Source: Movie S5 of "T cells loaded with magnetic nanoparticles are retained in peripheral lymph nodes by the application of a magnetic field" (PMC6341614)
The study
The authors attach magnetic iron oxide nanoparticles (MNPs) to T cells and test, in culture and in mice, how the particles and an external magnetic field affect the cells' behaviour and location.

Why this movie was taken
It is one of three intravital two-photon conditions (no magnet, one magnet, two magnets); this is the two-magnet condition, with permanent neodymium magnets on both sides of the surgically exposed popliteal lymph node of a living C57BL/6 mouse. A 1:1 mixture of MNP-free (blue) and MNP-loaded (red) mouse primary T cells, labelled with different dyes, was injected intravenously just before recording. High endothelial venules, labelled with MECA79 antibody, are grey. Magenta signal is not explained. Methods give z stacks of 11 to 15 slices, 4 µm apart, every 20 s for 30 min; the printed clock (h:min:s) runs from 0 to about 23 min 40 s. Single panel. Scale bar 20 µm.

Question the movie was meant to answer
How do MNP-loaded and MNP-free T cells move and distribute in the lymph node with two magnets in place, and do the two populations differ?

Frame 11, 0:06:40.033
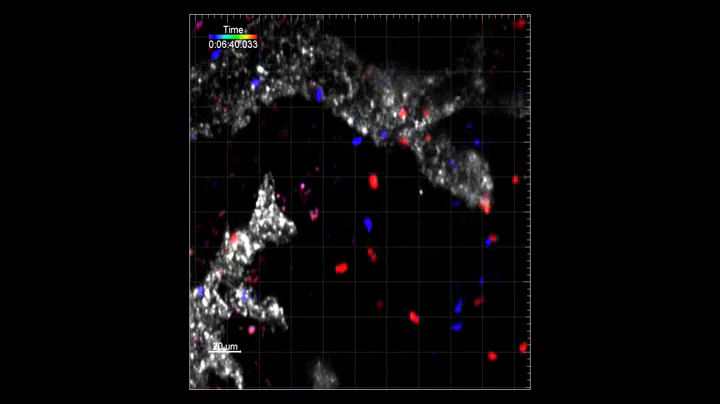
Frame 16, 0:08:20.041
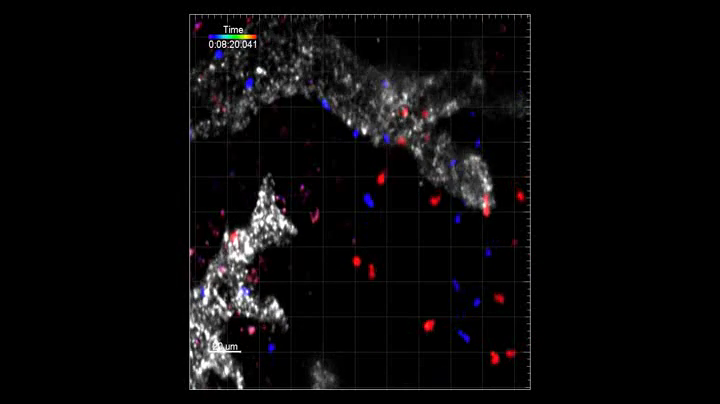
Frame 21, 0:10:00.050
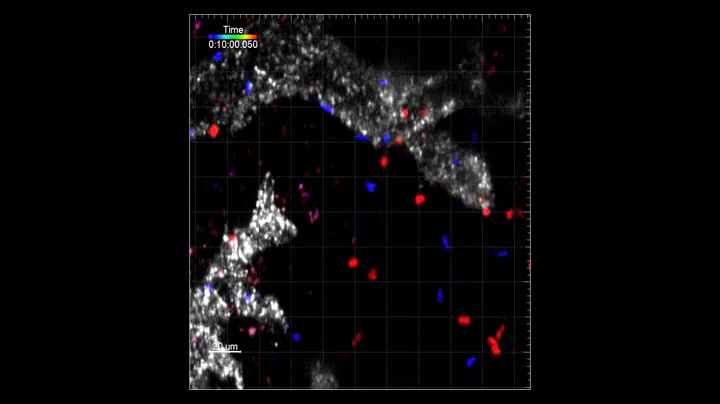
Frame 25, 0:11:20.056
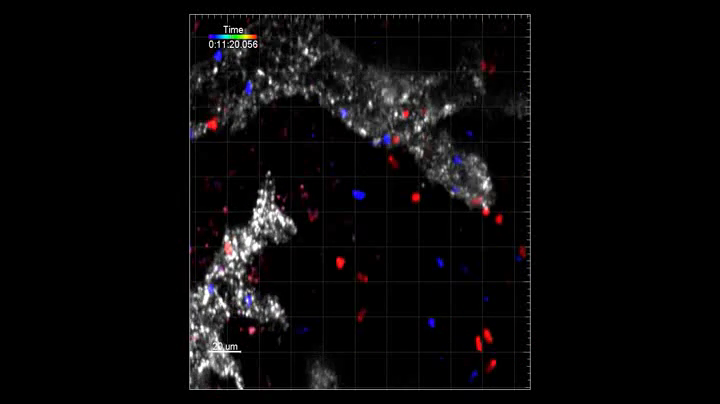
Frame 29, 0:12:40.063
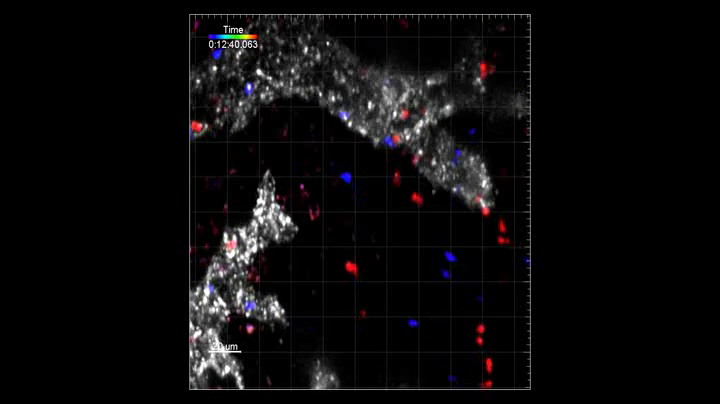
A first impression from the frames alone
A fast loaded T cell stops beside another loaded cell, and the pair stays confined and changes orientation for minutes. Seen: around 6:00–7:40 a loaded cell crawls quickly away from the lower venule (about 15 µm/min in the notes) and slows as it comes close to a second loaded cell. From about 7:40 to 14:00 both remain in a patch roughly 20 by 10 µm. They move apart, overlap near 12:40, change their relative orientation and separate again. A two-lobed loaded body is close to the same place at 17:40–18:00, but identity across the unrecorded gap is unknown. The notes treated this as separate pauses and encounters, not one long dwell. Inference: the cells may be arrested on an unlabelled dendritic or stromal cell, loosely coupled by short-range magnetic attraction, or pausing by chance. One particle-free cell near the upper venule also wanders slowly for minutes, so slowness alone is not specific to particles.

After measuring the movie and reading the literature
Two T cells pause together, probably by chance
Two particle-loaded T cells in a mouse lymph node slowed together, nearly stopped for about three minutes and stayed in one small patch for about six; single cells and particle-free cells also make such short stops when magnets are present, and nothing measured shows that the two cells hold each other.

Not testable here: depth, an unlabelled host cell, and a well-populated no-magnet control. Cause is therefore inferred.

What is seen is one pair of particle-loaded T cells that converge and slow together. Cell A peaks at 14-17 µm/min for about 40 s and falls to 2-4 µm/min; cell B comes from above at 7-14 µm/min and slows with it. The near-stop lasts about 3 min, frames 14-22. Both restart at frame 23, overlap around frames 28-30 and separate, within a patch of about 20 x 11 µm. Their centres are 11-17 µm apart through most of it, and the pair axis is steady at frames 16-25 rather than always turning. The two-lobed body after the clock gap is one cell in area and behaviour.

Short stops are not special to loaded pairs. In this movie 6 of 19 loaded and 4 of 14 particle-free tracks dwell for at least 140 s; 3 of 7 loaded and 3 of 4 free dwells have no neighbour within 20 µm. One pair dwells together nearby, against 1.02 expected when sites are shuffled; in the one-magnet movie 1 against 1.44. Without A and B, loaded cells are not slower near loaded cells. Attraction predicts closing and sticking; the gap widens and the cells part.

Several results go against an ordinary pause. A's confinement over 20 frames is the tightest of 20 tracks. Dwelling tracks number 0 of 11 without a magnet, 11 of 23 with one and 10 of 33 with two. With one recording per condition this cannot show a magnet effect, but it keeps one open, and free cells dwell too. No free-free joint pause exists in this movie. The pair has the steadiest axis of 13. And from frame 22 to 25 both cells shift 7 µm in matched steps, unmatched in 1000 distant windows, a window I picked afterwards.

A shared attractive site would explain that shift, but the patch is ordinary once A and B are removed (19.6% of 621 sites as busy), so I lowered that version to 20%.

The paper gives mean speeds, counts and trajectories, not pairs or dwells; its supplementary trajectory figure was unavailable. Hotspots and brief confinement of naive T cells are published. I call this a new example of known stop-and-go behaviour, claimed for this one pair only.

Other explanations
1. Slowing of single cells by field or loading, about 15%. FOR: dwelling tracks 0 of 11 without magnet, 11 of 23 with one, 10 of 33 with two; the paper's mean speeds are lowest with two magnets in both populations. AGAINST: free cells dwell too (4 of 14 here), and dwells do not rise from one to two magnets; one recording per condition, few cells in S3.
2. Depth or projection artefact, about 9%. FOR: A fades from 232 to 117 at frames 16-18 and B to 111 at frame 24. AGAINST: matched steps. Untestable here.
3. Short-range magnetic attraction, about 7%. FOR: both cells loaded, two magnets, 60 s co-movement, and the steadiest pair axis of 13 pairs with enough frames (R 0.998, next 0.954, a mixed pair), partly because both were stopped. AGAINST: the gap widens from 11 to 17 µm; the cells separate after overlapping; no general slowing near loaded cells; nearby joint dwells are at the shuffled level. Iron per primary T cell and local field are unknown to me, so no force estimate.
4. Adhesion or aggregation, about 4%. FOR: authors suggest it. AGAINST: projected bodies apart for most of the dwell.
Tissue drift is rejected.

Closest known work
Nearest: PMC4798282 (opened, passages). Naive T cells visit lymph-node 'hotspots' above a random null and move differently there; found in 37 of 41 fields. Same: T cells lingering locally without a known cue. Differs: 3D, statistical, no particles or magnets. Left as new here: one pair of loaded cells pausing together and a single 60 s matched shift; my data do not show that their patch is a hotspot.
PMC10672806 (opened, passages): naive lymph-node T cells have median confined ratio 0.15; cites short stop-and-go in nodes. Single cells only.
PMC6341614 (source, opened): mean speeds fall with magnets; pairs not analysed.
PMC6683429 (opened, passages): same group; some aggregation of MNP-treated T cells in vitro, no extra in tumours.
PMC6070610 (opened, passages): T cells associate more with stromal reticular cells than dendritic cells.
PMC4865483 (opened, passages): review of stromal and dendritic control of T cell speed.
Searches for magnetic attraction between labelled cells returned no report of it in living tissue.

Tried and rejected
Drift as the cause: rejected. Field-wide stall during the pause: rejected, median of other parenchymal cells 5-11 µm/min over frames 14-22. Slowing near loaded cells: not found, but weak (94 near-steps, 14 tracks) and no positive control for a small effect. Excess of joint dwells: not found, but only 11 and 12 dwells, so low power. Patch as a loaded-cell hotspot: not supported once A and B are removed, though two other loaded tracks and one free track pass later. Common field axis: not seen; axes 28 and 92 degrees in red-red pairs of the two magnet movies, geometry unknown. Blue object at (203,87) in S3: treated as static debris and excluded. A looser loaded pair in S3 (frames 4-13, 7-18 µm apart) shows neighbours without magnets but not a dwell. Tracking loses B at frame 28; later positions come from blob lists and images.

